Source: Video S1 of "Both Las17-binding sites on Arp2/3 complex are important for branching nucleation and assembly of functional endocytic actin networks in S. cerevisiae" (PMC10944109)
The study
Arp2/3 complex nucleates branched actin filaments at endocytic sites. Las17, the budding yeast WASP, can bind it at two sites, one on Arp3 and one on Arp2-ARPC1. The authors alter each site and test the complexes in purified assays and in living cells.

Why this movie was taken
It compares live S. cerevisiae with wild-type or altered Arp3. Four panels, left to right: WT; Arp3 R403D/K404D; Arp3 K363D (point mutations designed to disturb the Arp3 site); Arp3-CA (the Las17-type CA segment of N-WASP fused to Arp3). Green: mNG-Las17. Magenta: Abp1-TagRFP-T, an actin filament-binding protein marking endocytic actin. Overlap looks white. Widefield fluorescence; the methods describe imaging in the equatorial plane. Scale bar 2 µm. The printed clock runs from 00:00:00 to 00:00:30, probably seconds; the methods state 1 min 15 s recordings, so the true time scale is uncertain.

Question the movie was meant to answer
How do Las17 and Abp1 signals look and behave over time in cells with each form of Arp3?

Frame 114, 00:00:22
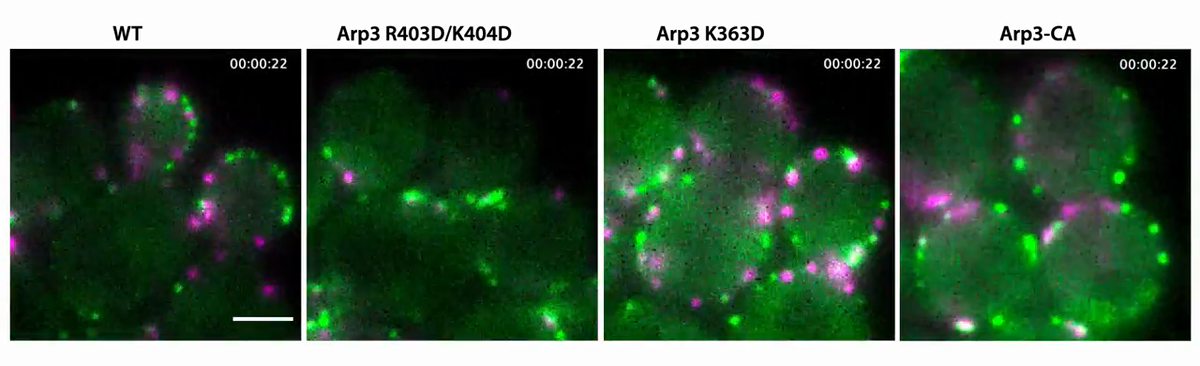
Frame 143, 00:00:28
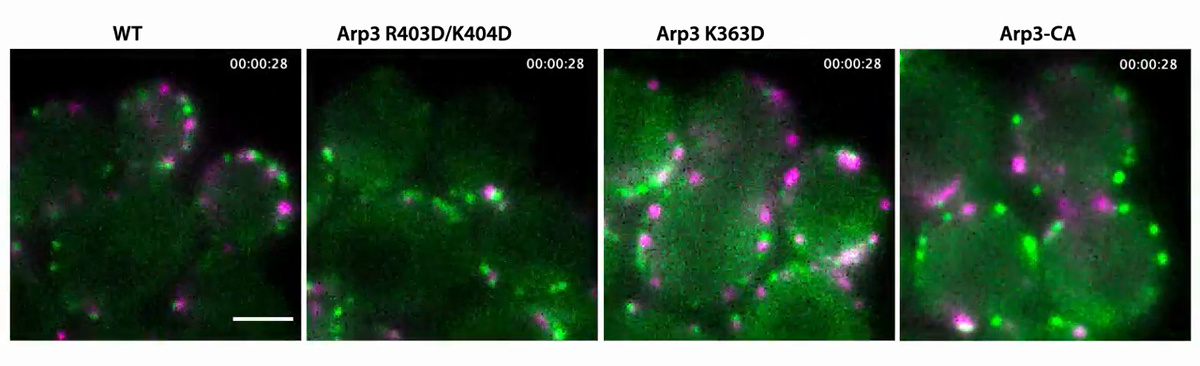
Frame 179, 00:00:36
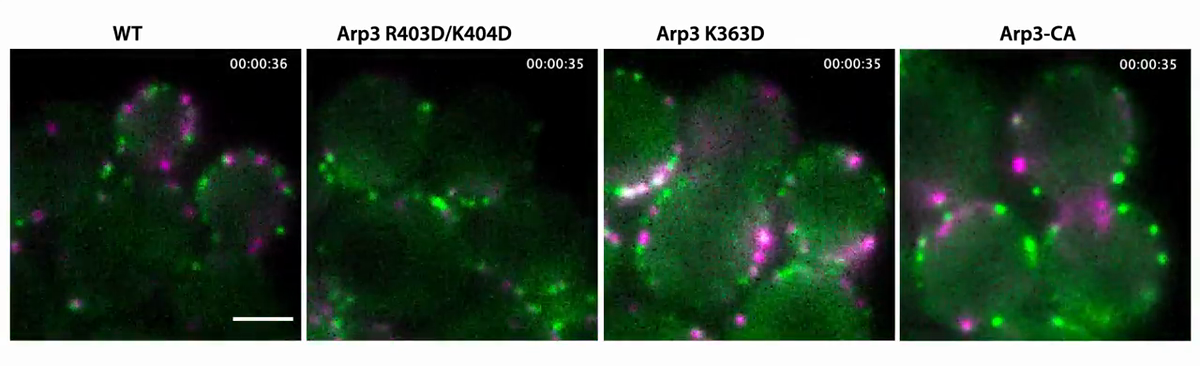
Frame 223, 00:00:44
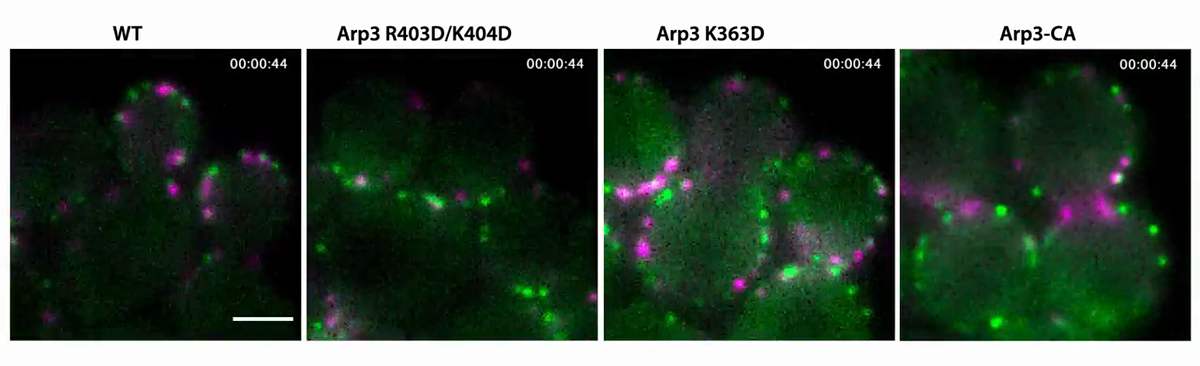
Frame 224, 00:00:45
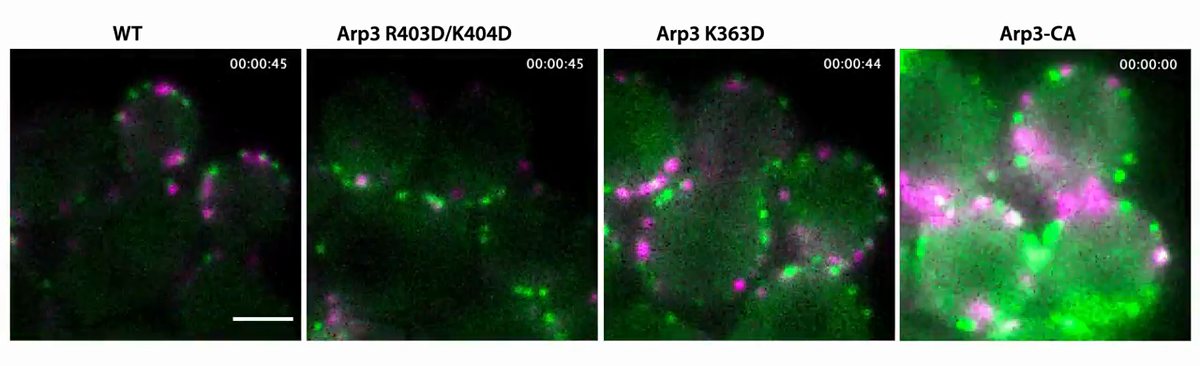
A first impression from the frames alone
Abp1 mass resolves into rod-like streaks, one rooted at a Las17 spot, resembling short actin comet tails. Seen: around 00:25-00:30 part of the mass becomes an oblique Abp1 streak roughly 1 µm long, with a small fixed Las17 spot at its lower end. At 00:34 a separate straight Abp1 rod of similar length lies below the mass. By 00:36 it is oblique, and by 00:38 it has faded into a smear, so its orientation changes within a few clock units. Wild-type patches here stay round or merge along the cortex. Known: when the coat is uncoupled from actin, as in sla2 mutants, Las17 stays at the membrane while Abp1-rich tails extend inward. Inference: Arp3-CA may cause a partial uncoupling, in which filaments assemble and flow away from a static nucleator without pulling membrane. This would explain the fixed Las17 and the broad actin masses with one mechanism. Patches lined up by chance or out of focus remain possible.

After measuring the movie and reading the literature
One actin rod tilts beside fixed Las17
In a yeast field whose actin-branching complex carries a fused WASP segment, actin forms rods about one micrometre long, as the authors already report, and one of the five lasting elongated actin objects measured there tilts within about two seconds beside a Las17 spot that stays still.

What decides the mechanism is missing. Whether actin flows from Las17, whether the rod tilts or shortens, and whether the coat is uncoupled need a bleached stripe, 3D imaging and a coat marker. None exists here.

The described shapes are real. In the Arp3-CA field a haze gathers below a Las17 spot at frames 158-164, sharpens into a rod about 0.9 µm long and 0.34 µm wide, turns, shortens and is a smear by frame 193. The Las17 spot moves no more than about a pixel, and the panel does not drift. An oblique streak of similar length lies above it at frames 132-150, with a Las17 spot on its edge rather than at its end.

Elongated objects were 9 of 985 in wild type and 41 of 780 in Arp3-CA; lasting ones were 0 and 5. K363D also gave 5, so the measure includes patches merged along the cortex. Video S2 shows a rod on a Las17 spot in Arp2-CA by eye.

Two wider claims did not survive testing. Tilting was found in 1 of 5 lasting Arp3-CA objects and 0 of 11 in three other mutant panels. Rod ends lie near Las17, but equally so in K363D, and only 2 of 5 Arp3-CA objects point at Las17 better than 90% of rotated axes. The upper streak does not.

For the one tilting rod, the outer part brightens first, then it draws in while its bearing from Las17 changes by about 27 degrees in about two clock seconds. A strand swinging through focus explains this more simply than a tail streaming from its base. Yet integrated signal rises, and haze spreads outward early on, so growth is not excluded.

The source paper already has the main point: clumps and elongated strands of Abp1, connected to the cortex, in severely defective mutants, citing this video and marking Arp3-CA in Fig. 3A, with bundling offered as a cause. Fig. 7C shows Arp3-CA asters in place of comet tails, though beads without Arp2/3 complex also form asters, so it only weakly opposes the comet reading. Supplement legends add nothing on strands; its images could not be opened.

The nearest other paper opened, PMC5559269, has Las17 riding the moving tip of comet tails; here Las17 stays still.

Verdict: true observation, already reported in outline, mechanism untested, with one unreported tilting event left over.

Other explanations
1. Comet-like outward flow from a static nucleator after partial uncoupling (the reader's idea), about 15%.
For: fixed Las17, rod off the membrane, 37.5% internalisation in Arp3-CA (Fig. 4B), early outward spread of haze.
Against: no steady outward streaming; outer end brightens first and then retracts. In vitro, Arp3-CA beads form asters without comet tails (Fig. 7C). That is weak, because beads without any Arp2/3 complex also form asters. Coat and flow untested.

2. Separate patches lined up or merged, about 15%.
For: crowded contact, widefield blur; K363D gives 5 lasting elongated objects and some look like merged patches.
Against: one continuous ridge keeps its form over about 10 frames and turns together. This rival is stronger for the upper streak, whose ends are not near Las17 more than chance.

3. Actin cable, or patch moving along one, about 5%.
For: length and speed compatible.
Against: Abp1 marks patches rather than cables (established knowledge); sharp over many frames.

4. Compression, drift or splice artefact, less than 3%. Against: continuous over more than 20 frames, no drift.

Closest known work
Nearest: PMC10944109 (source, opened): same strains and movie, cortex-connected Abp1 strands, bundling suggested. Left over: one tilting event beside a fixed Las17 spot.
PMC5559269 (opened): sla1 W41A/W108A pan1ΔPRD cells form Abp1/Sac6 comet tails with Las17 at the leading tip, changing focal plane as they move. Same: Las17 at one end of an Abp1 rod. Differs: there Las17 has left endocytic sites and travels; here it stays still.
PMC6834286 (search abstract only): crosslinker mutants, softer networks, poorer endocytosis.
sla2 comet tails: recalled, not tested; no such paper opened.

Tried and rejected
First elongation count caught panel borders; rerun with tighter crops. Upper-streak fits at frames 133, 136 and 145-154 caught the border and were dropped. Drift, repeats and splices rejected. Outward flow not seen in the kymograph, weak evidence in one plane. A general link of rod ends to Las17 was tested against rotated axes and not supported: 2 of 5 in Arp3-CA, and K363D objects are equally near. A general tilting behaviour was tested and not supported: 1 of 5 and 0 of 11. Saturation fractions in a check include white borders and are not used.

